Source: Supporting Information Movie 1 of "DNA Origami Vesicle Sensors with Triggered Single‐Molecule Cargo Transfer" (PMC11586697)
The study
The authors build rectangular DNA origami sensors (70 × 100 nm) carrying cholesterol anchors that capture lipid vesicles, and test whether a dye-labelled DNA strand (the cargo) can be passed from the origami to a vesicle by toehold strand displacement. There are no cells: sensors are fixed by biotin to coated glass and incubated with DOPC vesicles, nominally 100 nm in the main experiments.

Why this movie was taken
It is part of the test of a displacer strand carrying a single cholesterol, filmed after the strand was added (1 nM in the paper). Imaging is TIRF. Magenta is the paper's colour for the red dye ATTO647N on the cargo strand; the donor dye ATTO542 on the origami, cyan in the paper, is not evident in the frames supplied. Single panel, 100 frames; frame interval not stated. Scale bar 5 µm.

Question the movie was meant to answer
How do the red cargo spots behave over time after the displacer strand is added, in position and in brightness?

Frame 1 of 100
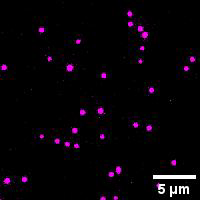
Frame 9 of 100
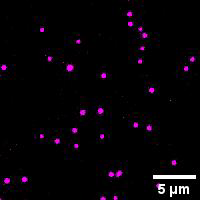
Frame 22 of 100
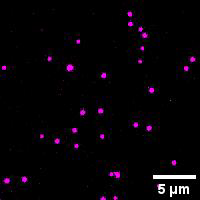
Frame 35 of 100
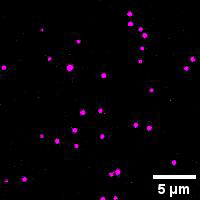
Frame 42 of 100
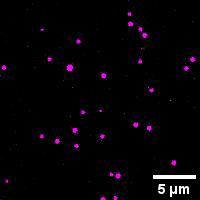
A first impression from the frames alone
One cargo spot stays leashed about its own off-centre point for the whole movie, with excursions too large for a 100 nm vesicle. Seen: the spot swings over roughly a micrometre but stays on one side of its fixed neighbour. It sometimes appears within one frame as an elongated or looped figure (34) or a two-lobed arc (37). It keeps the same territory after losing most of its signal at 44-47. Inference: a leash to the neighbour should let it circle the neighbour, so the one-sided territory points to a separate anchor to the side of it. Candidates are an origami or vesicle on a long flexible tether (stray DNA, a membrane nanotube, or an origami chain held by one biotin), or transferred single-cholesterol cargo exploring a rare giant vesicle or a supported bilayer patch. The patch is worth adding because DOPC vesicles can rupture on glass (established), and a patch would give a fixed boundary without a moving carrier.

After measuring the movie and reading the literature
A cargo spot held in a micrometre-wide swing
One glowing DNA cargo spot jiggles quickly within a patch about a micrometre wide beside a fixed neighbour for the whole movie, and its dyes appear to travel together on one trapped particle, although what holds that particle cannot be seen.

What cannot be tested comes first: no donor or membrane channel accompanies the movie, there is no recording without displacer, and the occupancy profile cannot separate a tether from a boundary (Gaussian, disc and dome fit equally). The cause therefore remains inferred.

The motion itself is real. One spot of about 29 tracked swings beside a fixed neighbour for 100 frames. The neighbour holds still within about 0.2 pixel while the spot covers 0.7 by 0.9 µm around a point 0.71 µm to its right, and 0 of 100 positions are left of it. A fit-free check of the neighbour's flanks agrees. Displacement saturates within one frame, so loops and arcs are paths smeared within an exposure, roughened by JPEG. An rms radius of roughly 0.3-0.4 µm is too large for cargo on a stationary 100 nm vesicle.

Bleaching provides a test the first reader did not use. The signal falls by a factor of about 2.6 at frames 44-47, leaving about one dye, yet the territory keeps its size (ratio 0.96, interval 0.61-1.46). In simulations of matched brightness, independent dyes give ratios near 0.33 for three and 0.51 for two, and reach the measured value in 0 of 240 runs; one rigid carrier gives 0.89-0.99. The data interval overlaps the upper tail of the two-dye case, so this is strong rather than conclusive. Compact images of the spot are rare before the drop and do not help. Dyes clustered on a patch would also pass the test.

I favour a vesicle-borne carrier on a flexible link, at 55%. A vesicle is likely because red signal needs vesicles after displacement (S6, S8), but this is general evidence. A carrier on a patch, or a stiff link to the neighbour, remains possible.

Repetition is weak. In the other movie, three of six mobile spots examined have a steady centre and plateaued displacement, and only one has a similar amplitude, with slower motion; others wander. That file is more mobile overall, 10 of 50 tracks above threshold, and fits the paper's description of Movie 1 better. The main file may thus be the two-cholesterol movie, said to lack mobility; this is inference.

The paper mentions motion and attributes it to cargo diffusion, without tracks or tethers. Tethered particle motion and cholesterol-DNA-linked liposomes are established. This is one accidental case of a known behaviour, useful as a caution that spot motion need not report cargo diffusion.

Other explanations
1. Multi-dye carrier (or clustered dyes) moving within a small bilayer patch or on a large vesicle: 22%. For: sharp-edged profile fits equally, D compatible; against: no membrane evidence. 2. Independent single-cholesterol cargo on a giant vesicle or patch: 5%. Against: 0 of 240 simulated runs reach the measured ratio; data interval overlaps two-dye tail. 3. Leash to the neighbour with a preferred direction (stiff tubule, hinged chain): 17%. For: within 0.72 µm, expected by chance for about 9% of spots at this density; against: off-centre, nearly isotropic cloud, 0 of 100 positions on the left. The first reader's refutation test (territory centred on neighbour) came out negative, but that does not exclude a stiff link. 4. Drift, JPEG or display artefact: about 1%; static spots stay still.

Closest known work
Nearest: PMC8517973 (opened), liposomes linked by cholesterol-DNA to a supported bilayer and tracked by TIRF; same type of carrier and linkage, but free 2-D diffusion on a continuous bilayer (tether D about 2.5 um2/s), no confined territory. PMC6187709 (opened), tethered particle motion: excursion set by a flexible DNA tether; designed tether and bead. PMC13046394 (passages opened), DNA-captured virus particles whose tethered motion explores its space between frames; deliberate tether, scattering readout. PMC8565350 (not opened), origami-liposome binding and strand displacement. Left as new: only that such motion occurs, unplanned, for a cargo spot in this assay.

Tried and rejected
Pooled shape to separate tether, patch and dome: failed, fits differ by about 1%. Precise diffusion coefficient: failed, static-spot blur bias. Compact frames as evidence that dyes ride together: withdrawn, few frames are compact by width and simulation shows no discrimination. First simulation: post-drop brightness was too low (1,932 against 3,075), replaced by a matched one. That all mobile spots in the other movie repeat this: rejected, most are slower or wander. Wide-window blur estimates there: unreliable, a static spot gave 0.109 um2. Loops as structure: rejected.

